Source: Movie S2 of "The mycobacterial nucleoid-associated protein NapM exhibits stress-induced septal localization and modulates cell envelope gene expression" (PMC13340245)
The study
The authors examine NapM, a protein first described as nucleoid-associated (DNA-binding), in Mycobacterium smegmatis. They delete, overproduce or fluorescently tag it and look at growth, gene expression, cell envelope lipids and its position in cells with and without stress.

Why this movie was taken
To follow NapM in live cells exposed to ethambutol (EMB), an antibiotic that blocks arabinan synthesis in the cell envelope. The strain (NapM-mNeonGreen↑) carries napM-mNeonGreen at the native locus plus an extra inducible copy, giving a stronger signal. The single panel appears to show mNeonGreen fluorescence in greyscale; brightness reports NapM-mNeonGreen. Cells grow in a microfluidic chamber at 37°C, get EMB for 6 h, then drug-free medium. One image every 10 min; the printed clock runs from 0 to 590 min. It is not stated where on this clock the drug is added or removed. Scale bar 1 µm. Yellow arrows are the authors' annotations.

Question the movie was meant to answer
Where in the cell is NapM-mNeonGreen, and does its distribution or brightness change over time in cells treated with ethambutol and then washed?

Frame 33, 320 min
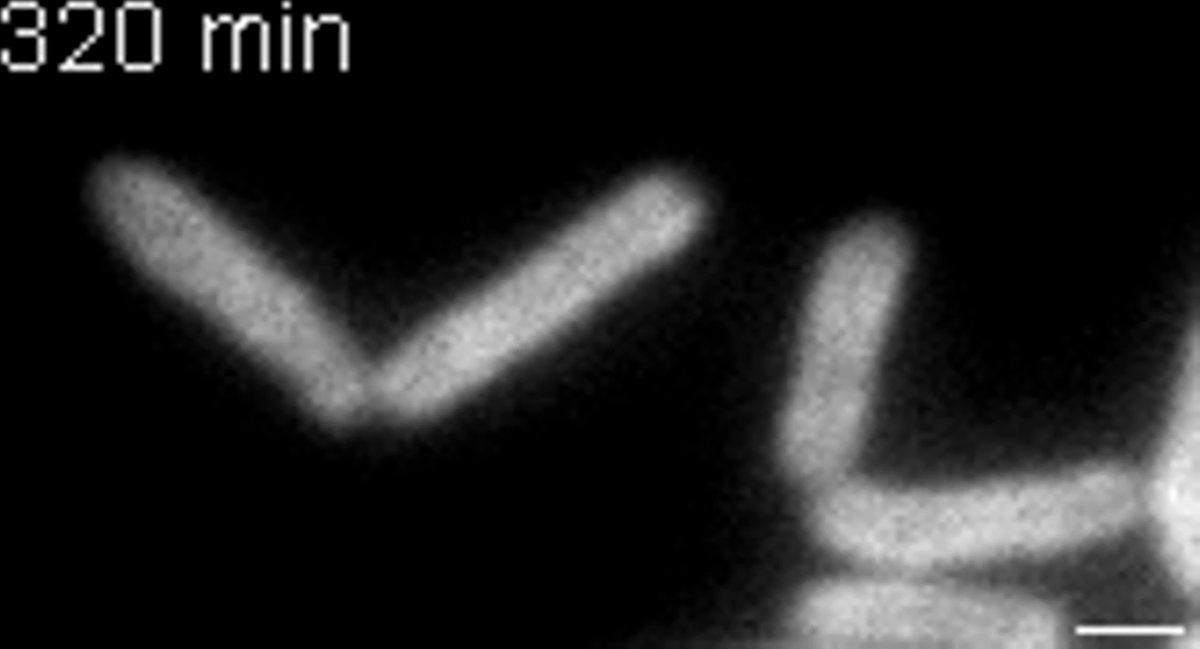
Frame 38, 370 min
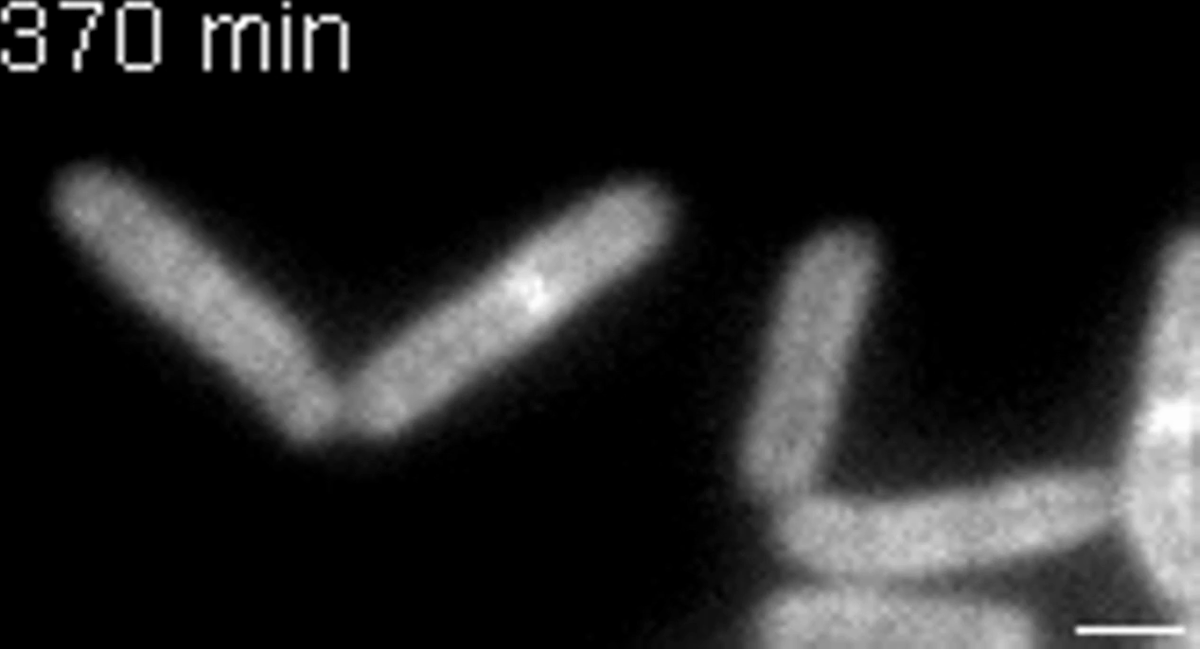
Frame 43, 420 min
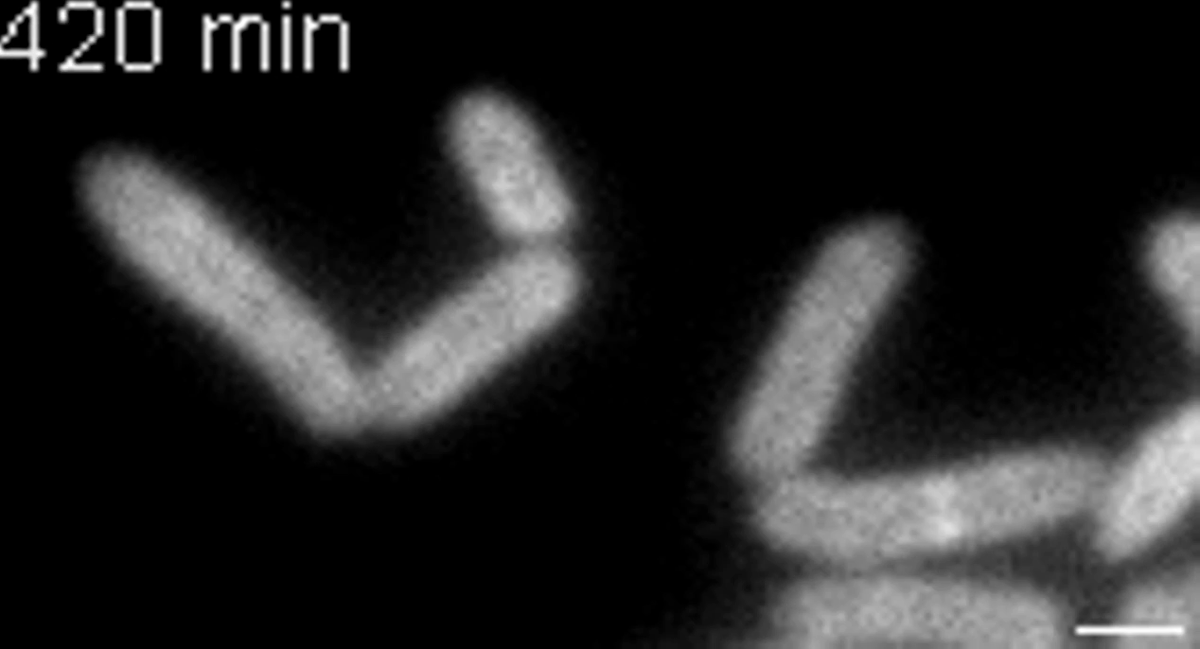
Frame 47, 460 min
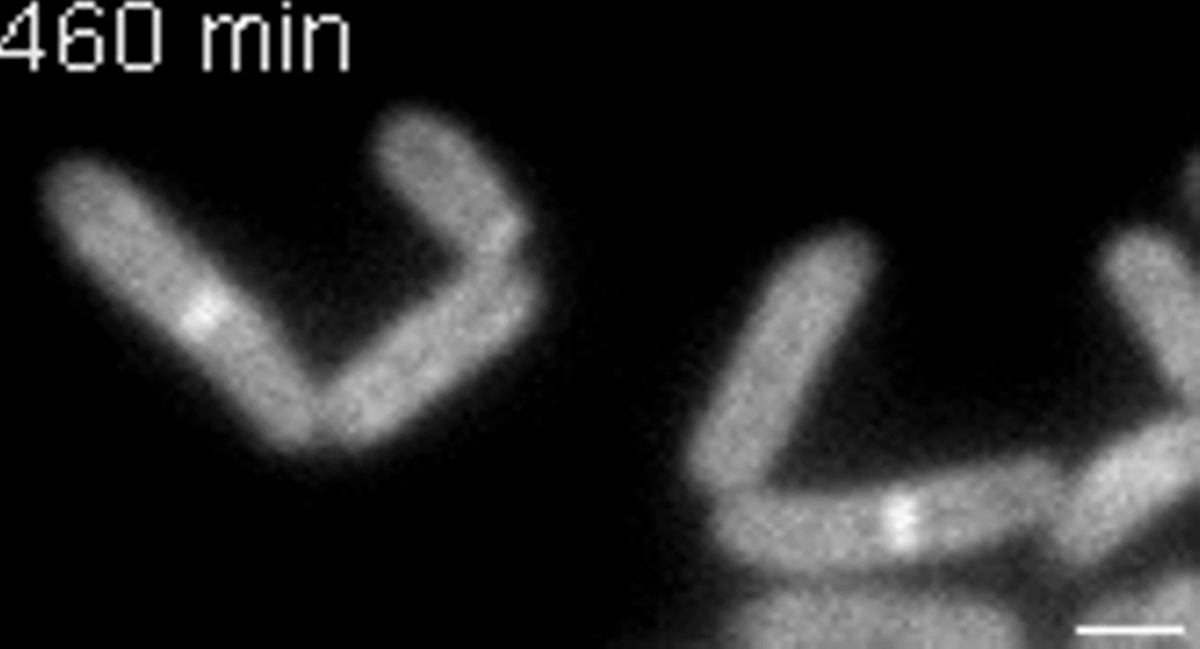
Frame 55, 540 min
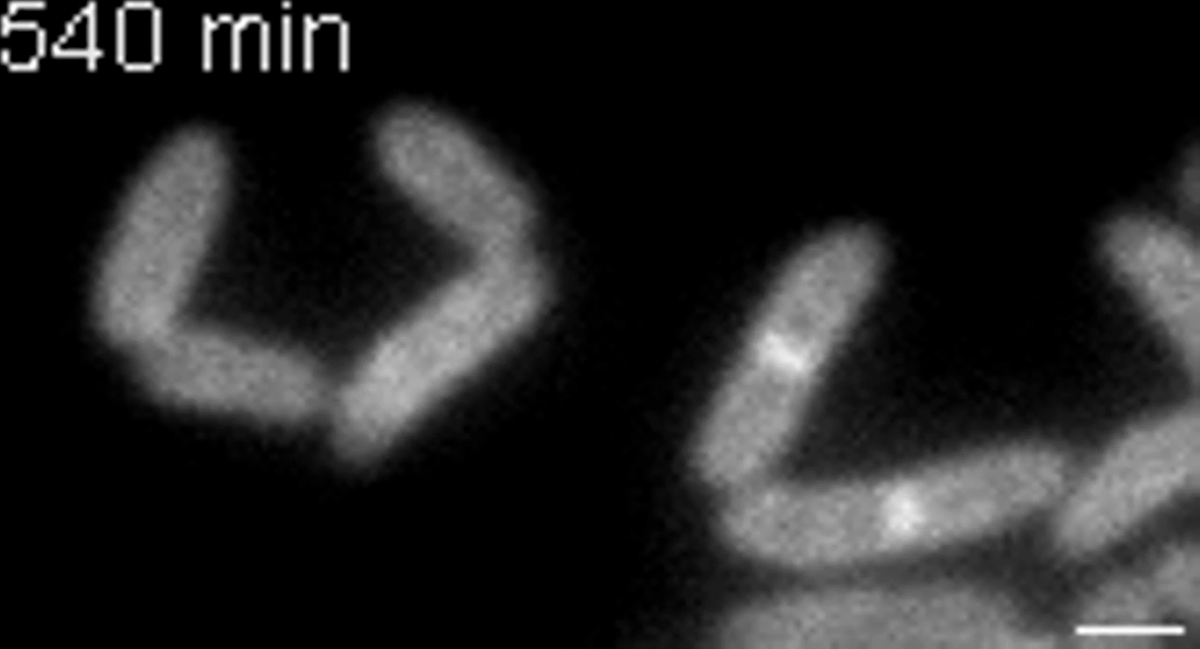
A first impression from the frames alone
The NapM focus is replaced by one brighter compartment before the cell folds. Seen: the focus is present at 380 min. At 400 min it is gone and the compartment toward the free pole is brighter, with an abrupt edge near the former focus, while the cell is still straight. By 420 min the cell has snapped and the difference has mostly faded. Inference: a septum may already be closed, with NapM released mainly into one side, which would place release before outer-wall fracture. The quick fade then needs an explanation, such as turnover, rebinding or refocusing. Tilt just before the snap could brighten one half, and the attached sister also brightens in this frame.

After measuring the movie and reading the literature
Half of a dividing bacterium briefly brightens, narrows
In one of five measured divisions, the bright spot at the division site vanished and one half of the cell looked brighter but also narrower in two consecutive images before the cell folded; this fits a brief change in shape or position better than protein being poured into one side, but the cause is untested.

The tests that would settle this, z-stacks and an inert fluorescent protein, cannot be run on this movie, and the event was seen in one of five measured divisions. What follows concerns that one cell.

Mycobacteria build a septum, then break the outer wall suddenly so that the daughters snap into a V. Under ethambutol, tagged NapM collects at the septum. The first reader saw the focus give way to one brighter half before the snap, and suggested NapM release into one sealed side.

The sight is real. The focus is present at 390 min and absent at 400 min; the half toward the free pole is brighter at 400 and 410 min, and the cell has folded by 420 min. The ratio between halves goes from 0.99 to 1.37, then 1.21, and is near 1.05 after folding. The seven earlier frames lie between 0.93 and 1.11. Saturation and general brightening (3-8%) do not explain it.

One-sided release is not supported as the main cause. The bright half is also narrower: 82 px before, 73 at 400 min, 77 at 410 min, 81-84 after folding, while its partner does not narrow. Release would not narrow a compartment, and the extra light in the focus covers at most 35-60% of the gain. The half's total was similar at 400 and 430 min, so the fade needs no turnover.

Some measurements go against a purely geometric reading. The half's total before the event was lower than during or after it, so part of the focus may have entered this side. The whole arm rose 8.9%, matching its sister (8.5%) but exceeding the neighbouring pair (2.5%). Its tip edge sharpened, which leaves some room for refocusing, although the lateral edges did not. In the other four divisions, the narrower half was brighter in only one. Tilt is disfavoured because length hardly changed.

The likeliest reading is a change in the half's shape or seating in the chamber, or brief water loss; this is inference. The sharp step suggests that the halves were already separate, but closure is not shown. Rapid separation follows septation in this species, and a straight separation mode exists, so straightness at 400 min does not prove an intact wall.

The other four divisions show no step (0.87-1.09); movies S1 and S3 could not test it. The paper's text and the supplements opened do not mention it; the image of Fig. 5D was not available. One event, probably geometric: low interest.

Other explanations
1. Focus released mainly into one side (first reader), about 12% as main cause. FOR: focus lost in the same frame, step at its position, distal total stays higher afterwards. AGAINST: covers at most 35-60% of the gain, does not narrow a compartment by 11%, would not reverse in 20 min. A minor share is quite possible.
2. Rigid out-of-plane tilt, about 10%. FOR: snapping cells can tilt; tip edge steeper. AGAINST: arm length 445 to 448 px, tip-to-notch distance about unchanged, so little foreshortening; tilt does not narrow a rod.
3. Refocusing, about 13%. FOR: narrower, brighter, steeper tip edge. AGAINST: lateral edges no sharper, proximal half unchanged. Mixed tilt and refocus not excluded.
4. Lamp or exposure change, under 5% as main cause: 3-8% only.
5. Wall already fractured at 400 min while straight or out of plane: compatible with the best reading; M. smegmatis has a straight separation mode, so straightness does not prove release preceded fracture.

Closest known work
PMC4999543 (passages opened), nearest: M. smegmatis snaps within about 10 ms following septation, and some cells separate in a straight mode. Same: separation follows septation and cells can remain aligned. Differs: no cytoplasmic reporter step or one-sided narrowing in the passages read. Left as new: only the two-frame brightening and narrowing of one half, in one cell.
PMC13340245 (opened, source): septal NapM lost at V-snapping; no step.
PMC10714820 and PMC6377630 (search listings only, not opened): DivIVA partners, and NapM with DnaA; not evidence either way.
Searches returned no report of a one-sided transient; they match titles and abstracts only.

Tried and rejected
Saturation and general brightness, refocusing by edge widths, foreshortening by length, focus mass balance, other divisions, other movies. Automatic edge measurement failed for post-snap halves; those values come from hand-placed axes and the f44 watershed. A cell at the right edge has one brighter daughter after snapping in f40-43, but it is cut by the frame and long-lived, so not counted. The novelty label 'artefact' means most likely geometric or optical; it is not proven.

